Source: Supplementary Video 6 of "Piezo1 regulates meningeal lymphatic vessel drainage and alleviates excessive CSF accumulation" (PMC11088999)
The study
The authors ask what the mechanically activated channel Piezo1 does in lymphatic vessels and in fluid drainage from the mouse brain, using gene deletion, overexpression and Yoda1, a small-molecule Piezo1 agonist. Part of the work tests isolated collecting lymphatics outside the body.

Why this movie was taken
It is the last of six videos of one vessel, a collecting lymphatic from mouse flank skin connecting the axillary and inguinal lymph nodes. The vessel was excised, cannulated on glass pipettes and held at 3 cmH2O. The earlier videos show it in Krebs buffer, with 2 µM Yoda1, with 100 µM l-NAME (an eNOS inhibitor), and just after both were added. Here it has had 5 min of superfusion with both drugs (the Methods give 1 µM Yoda1 for the quantified experiments). Single panel, greyscale transmitted light, no fluorescent marker. The methods describe recording inner diameter at 30 Hz; no clock or scale bar is visible in the frames supplied. Mouse genotype is not stated.

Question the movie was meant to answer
What is the vessel's diameter and contractile activity at steady state with both drugs present?

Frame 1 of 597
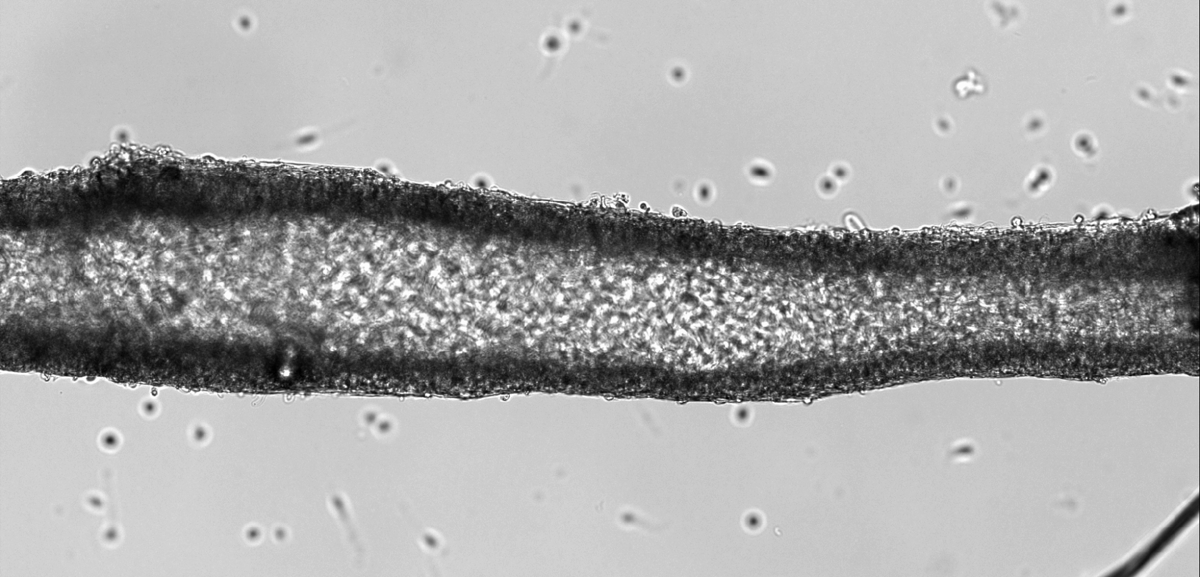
A collecting lymphatic pumps lymph by itself: an endothelial tube, divided by one-way valves, is wrapped in lymphatic muscle cells. From other work, these muscle cells fire spontaneous action potentials, L-type channels admit calcium, and the segment squeezes rhythmically over a background of sustained tone. Endothelial cells moderate this. When flow opens mechanosensitive channels such as Piezo1, calcium enters and can activate eNOS, and nitric oxide then relaxes the muscle through cGMP, lowering tone and often weakening or slowing the beats. Yoda1 opens Piezo1 without flow, while l-NAME blocks eNOS. Together they ask what Piezo1 activation does once nitric oxide is removed: whether dilation persists, pumping returns, or calcium entry into the muscle itself raises tone.

After five minutes in both drugs, this vessel is pressurised and open, with a continuous bright lumen between two dark wall bands. The bands look thick relative to the lumen, which fits a muscle coat holding tone, although refraction at the curved edges exaggerates them; in the companion recording with Yoda1 alone, the same wall is thin around a much wider lumen. The vessel is wider in one stretch and narrower toward the other end, without a sharp constriction. The companion Krebs recording shows valve leaflets in the wider stretch, so its bulge is probably a valve sinus; here the leaflets are barely visible. One frame cannot separate diastole, contraction or sustained tone; the movement of the inner wall over time will decide that.

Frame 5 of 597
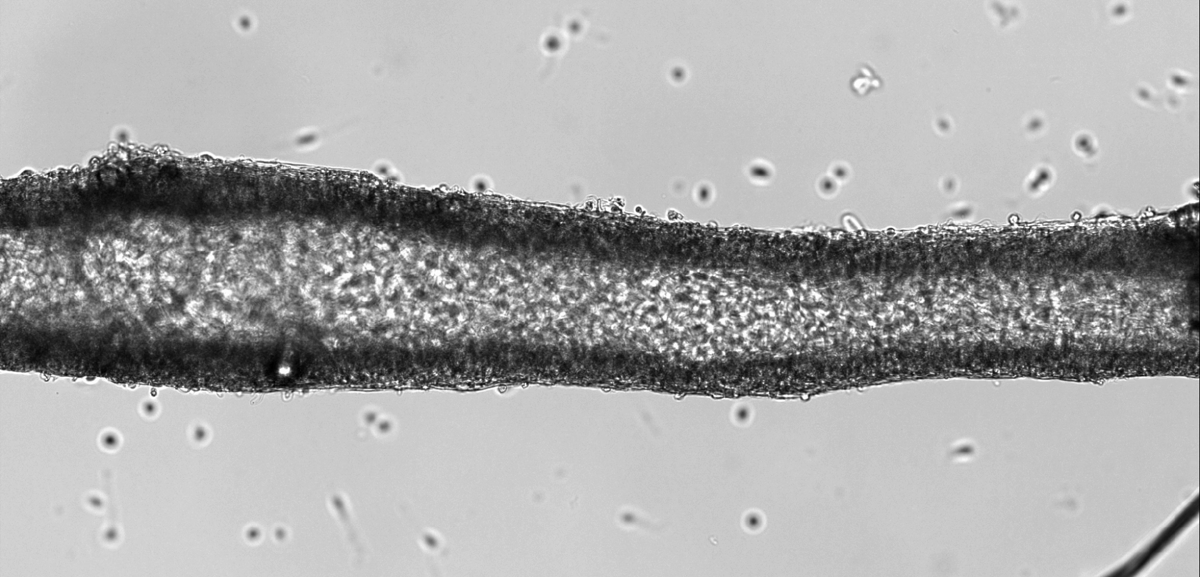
The lymphatic muscle is contracting along the middle of the segment. Both walls move inward, first on the side nearer the narrower end and over the last two or three frames on the side nearer the wider end, and the lumen narrows by roughly 15–20% while the dark wall bands broaden. Opposite walls approaching each other points to circumferential shortening, since a drifting vessel would carry both the same way. The ends change less: the narrower end is already tight and just starting to reopen, so the squeeze probably passed there first.

In other lymphatics, such a twitch follows an action potential that passes between coupled muscle cells and admits calcium through L-type channels; probably the same happens here. If the movement grows and then reverses, pacemaking has survived, or returned, with Piezo1 agonist present and eNOS inhibited. A slow rise in tone seems less likely. A companion recording with almost the same number of frames is described as about 2 min long, or roughly 0.2 s a frame, which would put this change in under a second. Relaxation afterwards would settle it.

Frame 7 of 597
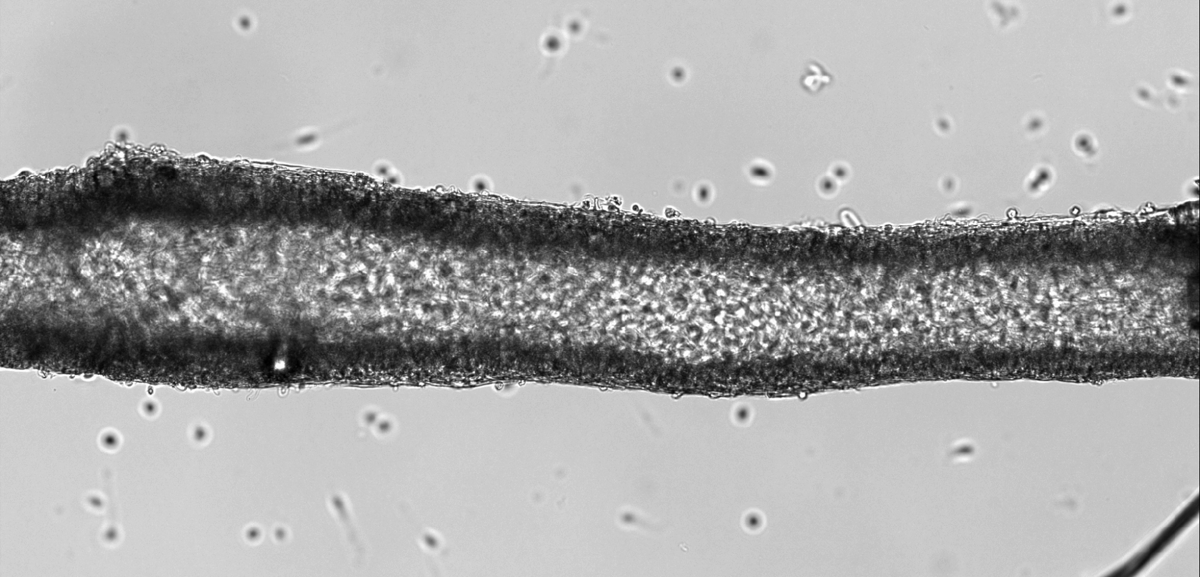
The lymphatic muscle is now out of step along the segment: the narrower end is relaxing while the middle reaches its tightest and the wider end is still contracting. At the narrower end, the inner walls move apart, widening the lumen by roughly a sixth, and the outer edges also spread slightly, so the vessel itself has reopened there. At the wider end, both outer walls edge inward and the lumen loses nearly a tenth.

This reversal supports a phasic twitch over a slow rise in tone. The staggered timing would fit a contraction wave travelling from the narrower toward the wider end, probably as excitation passes between coupled muscle cells, with the first region to fire repolarising and clearing calcium first. Alternatively, fluid pushed out of the contracting stretch could be distending a slacker neighbour, and one beat cannot exclude that. Pacemaking therefore appears active in both drugs, but a full refill and repeated beats are still needed to confirm rhythm.

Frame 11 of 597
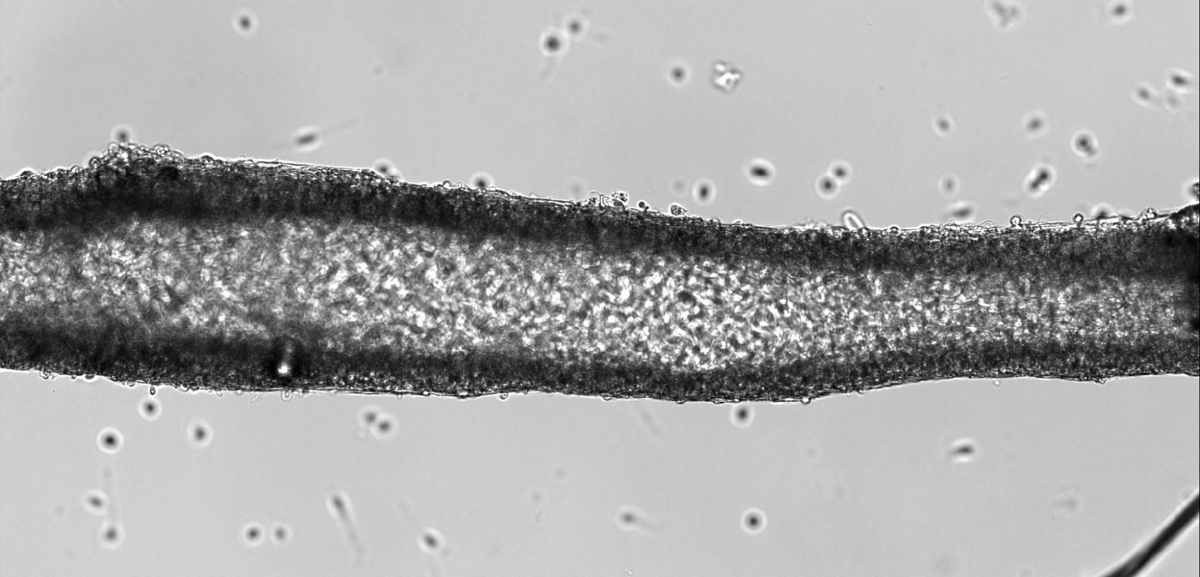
The lymphatic muscle in the middle of the segment is relaxing and refilling while the narrower end tightens again. In the middle, the inner walls part and the lumen regains roughly a quarter of its tightest width. The wall bands thin and the outer edges spread, so the tube itself is widening. At the narrower end, the lumen closes down and the bands broaden. The far wider end reaches its tightest and is only starting to reopen.

This completes a squeeze-and-release in the middle, which favours phasic activity over a steady rise in tone. The narrower end was tight near the start, opened, and is tightening again within about ten frames, so it is probably already firing the next beat while the middle is still recovering from the last. That fits one orderly wave repeated at short intervals; separate pacemaker sites firing out of step are possible but are not needed to explain it. Probably some stroke is wasted, since fluid can shift into the relaxed neighbour. Whether Yoda1, eNOS block or the preparation causes this cannot be told here.

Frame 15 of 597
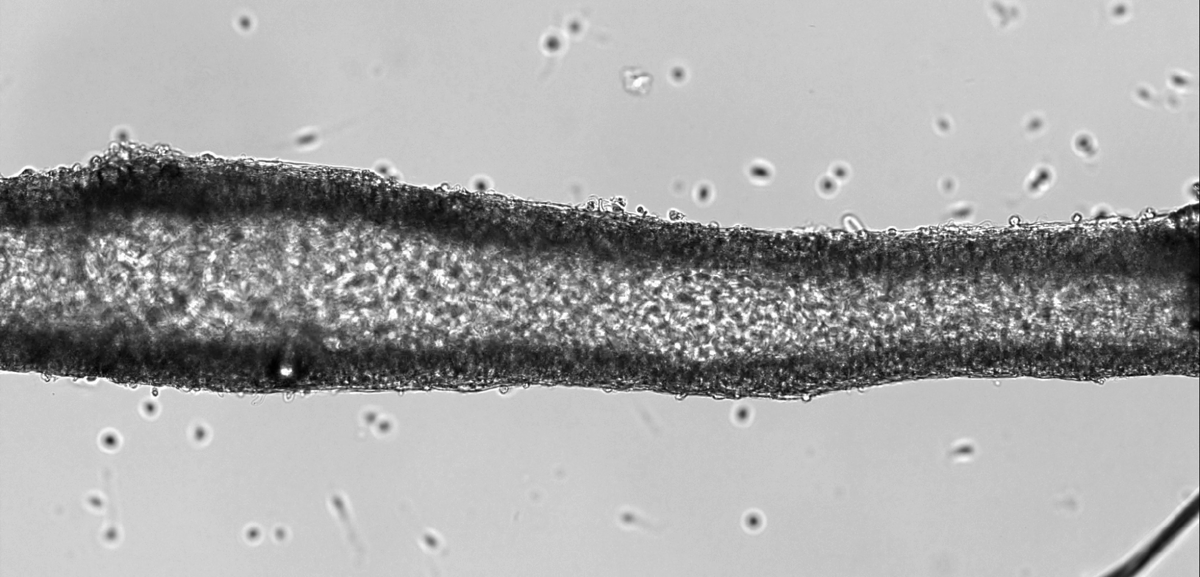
The lymphatic muscle in the middle of the segment is contracting again, a few frames after it refilled. The inner walls close in, the lumen loses roughly 15%, the wall bands broaden and the outer edges draw in slightly. The squeeze begins on the side nearer the narrower end, and the part nearer the wider end closes later. The far wider end is still open.

The narrower end had already tightened, so this looks like the next in a series of waves travelling toward the wider end, probably through coupled muscle cells. This second squeeze supports recurrent, shallow phasic activity in both drugs, with the muscle never emptying the lumen.

The squeezes recur about every ten frames, which would be about 3 per second at 30 Hz. That is much faster than other lymphatics usually beat, so the movie has probably been subsampled. At roughly 0.2 s a frame the muscle would beat about once every two seconds, a more plausible rate.

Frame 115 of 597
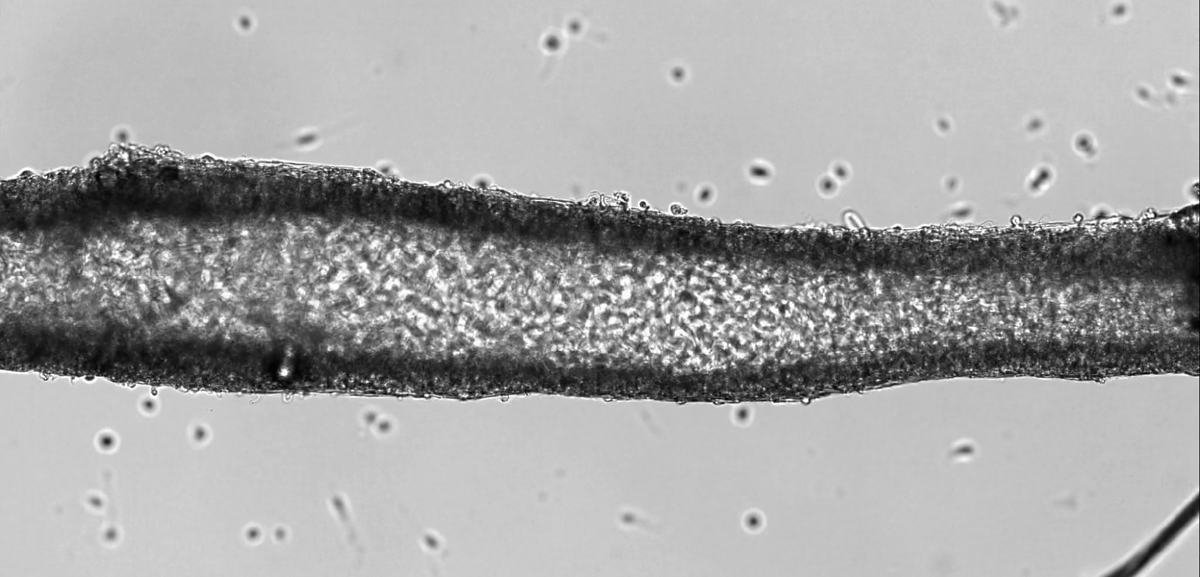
The lymphatic muscle has settled into a repeating pattern, with no dilation or spasm. Over about a hundred frames the middle of the vessel still moves between much the same contracted and relaxed widths. This fits a steady state in both drugs rather than a transient twitch or progressive change in tone.

In the latest cycle, the middle tightens first on the side nearer the narrower end, then closer to the wider end. The narrower end has largely reopened by then, and it squeezes again as the middle refills. The repeated order strengthens the case for a conducted wave, probably carried by action potentials through gap junctions. The cycle now takes about 13 frames, slower than the 10–11 at the start, so the pacemaker has slowed a little.

Piezo1 agonist therefore has not silenced pacemaking or conduction while eNOS is inhibited, as expected if Yoda1's relaxing effect depends largely on nitric oxide. The fast, shallow waves are not a product of either drug: in the companion Krebs recording this vessel beats every 11–15 frames, with the same direction of travel and similarly shallow strokes.

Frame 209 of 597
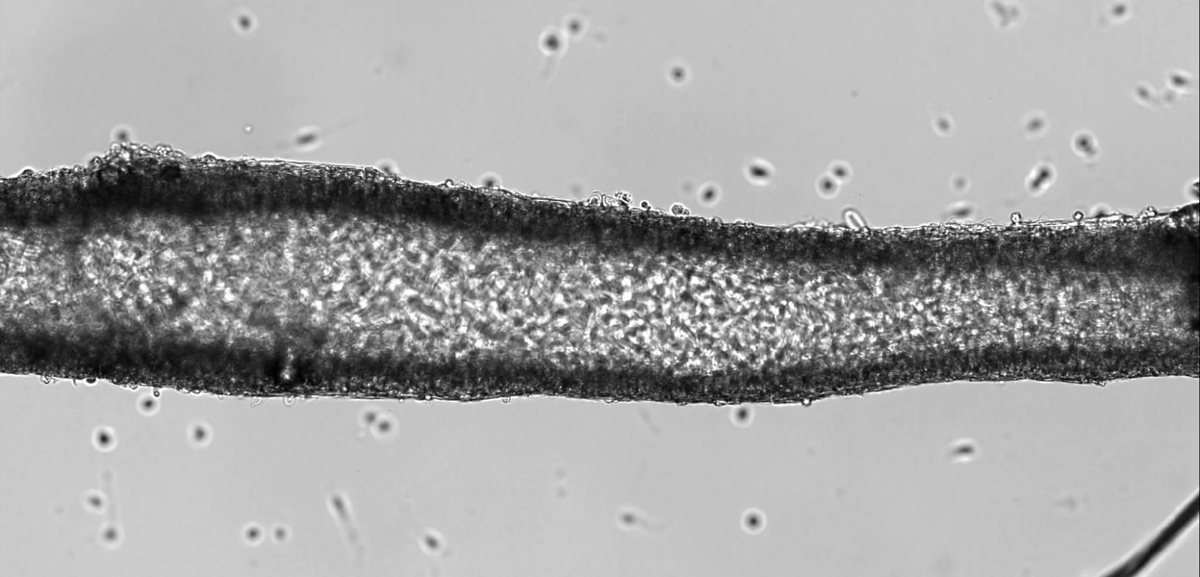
The lymphatic muscle is keeping a steady rhythm many beats later, so its pacing looks sustained under both drugs. A cycle takes about 14 frames, slightly longer than before, and the squeeze again passes from the narrower end toward the wider end. When refilled, the middle is about 5% wider than in the faster beats at the start, probably because each pause leaves more time to fill; there is no sign of spasm or failing beats.

The middle closes over about six frames, stays narrow for about three, then reopens over about five, starting on the side that contracted first. At its tightest the lumen has lost a little over a quarter of its width. The brief hold would fit calcium staying raised through an action potential plateau, as described in other lymphatics.

The muscle's return to the same width each cycle argues against an agonist-driven spasm, but it does not relax completely: with Yoda1 alone, the companion recording shows a resting lumen about a third wider than here. Tone is therefore held between beats. That, with the continued firing, argues against a strong relaxing signal from Piezo1 that bypasses nitric oxide.

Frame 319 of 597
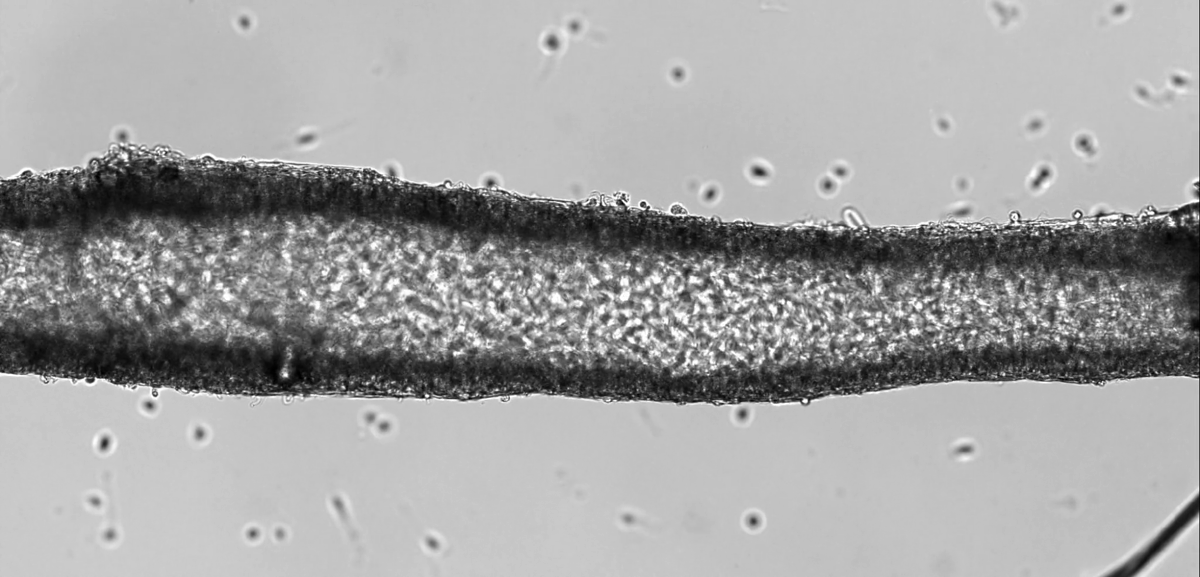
The lymphatic muscle is keeping its rhythm, tone and squeeze strength unchanged over roughly eight more cycles, so each beat apparently clears its calcium well enough to prevent gradual stiffening. The refilled lumen and wall bands match the earlier state, a cycle still lasts about 14 frames, and the middle narrows by a little over a quarter before reopening.

The squeeze again starts at the narrower end, which is well into reopening by the time the middle is tightest. The part of the middle closer to the wider end closes and reopens last, followed by the wider end itself. This fixed order suggests one dominant pacemaker at or beyond the narrower end, probably driving the rest through gap junctions. In cannulated rat lymphatics, nearly all contractions also begin at or near one end of the vessel (PMC12148206), and this one travels the same way in Krebs alone, so I would not attribute the site to either drug. The narrower end squeezes again while the middle refills, so its muscle has already recovered excitability, and lymph could slosh back and forth as well as advance.

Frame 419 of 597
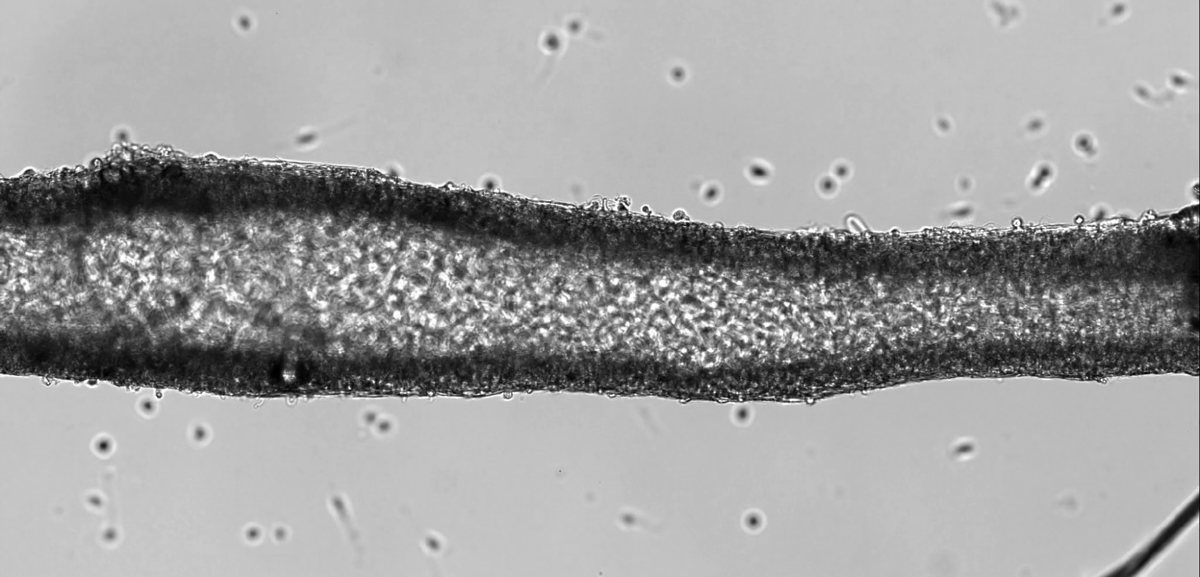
The lymphatic muscle is still pacing steadily under both drugs. About seven cycles later, the lumen and wall bands at a matching point in the beat look the same, a cycle still takes about 14 frames, and the middle still closes by nearly a third. Neither delayed nitric oxide-independent dilation nor creeping tone is visible, so firing, calcium clearance and refilling appear balanced.

The narrower end is tight in this frame and the adjoining middle is beginning to close, with the same order as before. The far wider end joins every beat: its lumen narrows by about a quarter, reaching its tightest one or two frames after the middle, so the wave crosses the whole visible segment. Its outer edge moves less than the middle's, perhaps because the valve region there is stiffer.

The middle is tightest about two to three frames after the narrower end, roughly a fifth of a cycle. Cell-to-cell excitation would produce such a lag. The lag is similar in the companion Krebs recording, so it is not clearly a drug effect, though without a length scale I can't say whether conduction is abnormally slow.

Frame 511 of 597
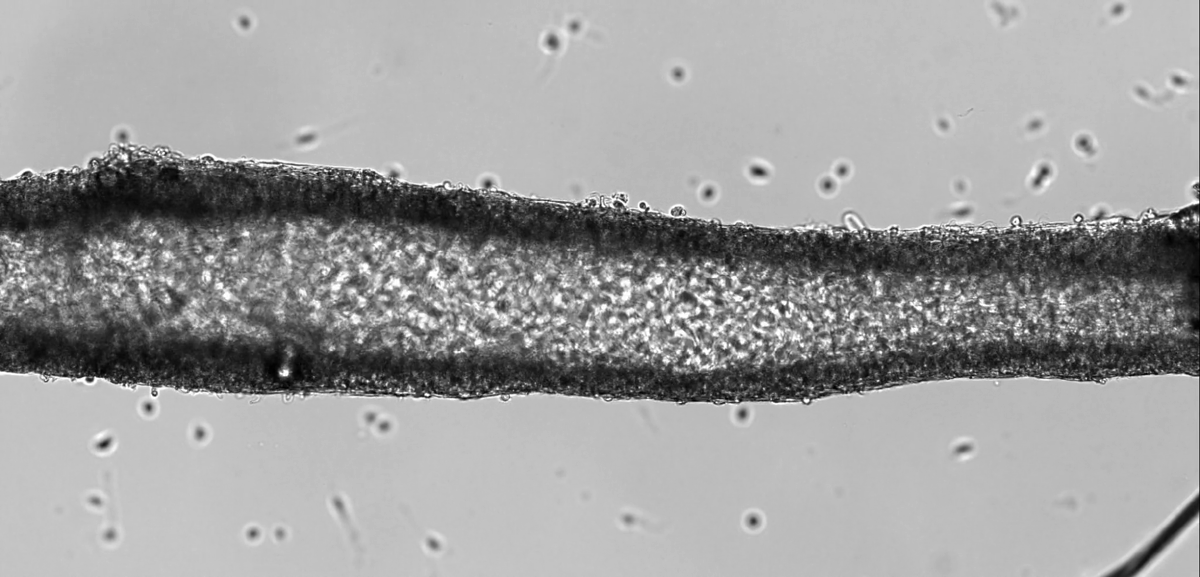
The lymphatic muscle has sped up since about frame 430: beats now come about every 11 frames instead of 14. The middle is tight, fully open, tight again and nearly refilled within little more than these 14 frames. The refilled lumen is only a few per cent smaller than about ninety frames ago and the middle still narrows by about a quarter, so Piezo1 agonism with eNOS blocked shows no visible late dilation or spasm here.

The middle closes over about five frames, holds briefly and reopens over about five, leaving almost no diastolic pause. The narrower end is already squeezing again as the middle finishes refilling, so the wave order is intact. The strokes are slightly smaller than in the slower beats, as expected if a shorter pause leaves the muscle less time to relax and fill. Probably the muscle recovers excitability quickly and refires almost at once. The companion Krebs recording shows the same wandering between about 11 and 14 frames before any drug, so the change of rate need not be caused by either one.

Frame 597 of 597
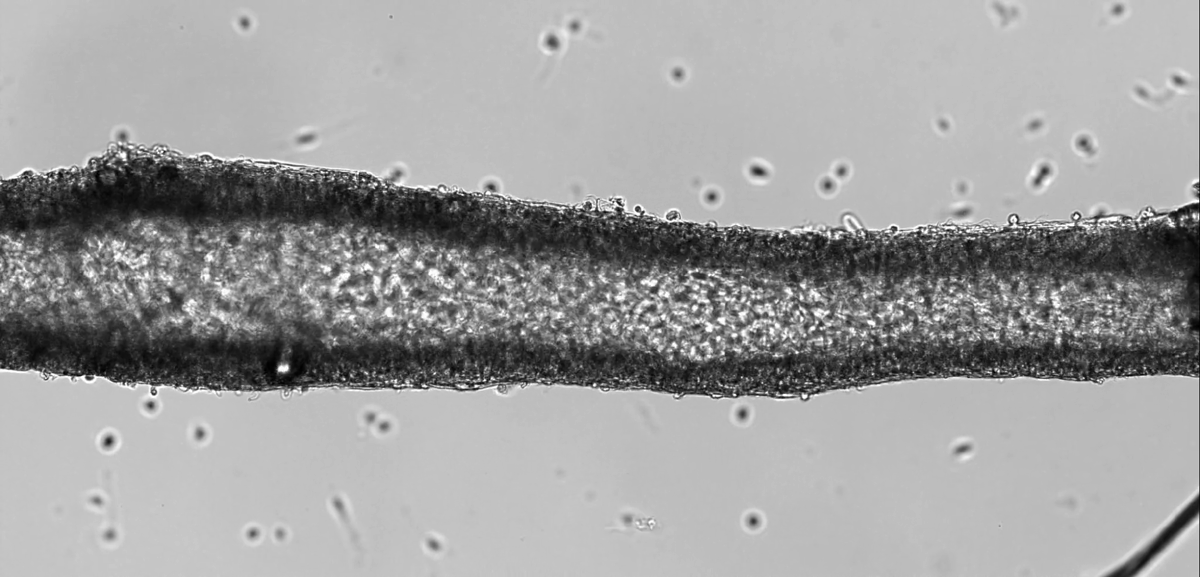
The lymphatic muscle ends the movie still pacing the vessel, part-way through another squeeze. The middle is closing from the side nearer the narrower end, so its lumen is about a fifth narrower than in its refilled state a few frames ago; this is a difference in beat phase, not added tone. In the beat just finished, the middle tightened, held for about three frames, and reopened to a similar width. The narrower end again contracted as the middle refilled, so the conduction order is unchanged.

The last beats fall about 12 frames apart, so the pacemaker has slowed slightly again after the faster stretch.

At steady state with both drugs, tone is held and shallow waves recur without failing. Muscle pacemaking therefore tolerates Piezo1 agonism while eNOS is inhibited. With Yoda1 alone, the companion recording of this vessel shows a resting lumen about a third wider than here and roughly a quarter as many beats. Neither effect appears here, which supports a relaxing action of Yoda1 that works largely through nitric oxide, in this one vessel.

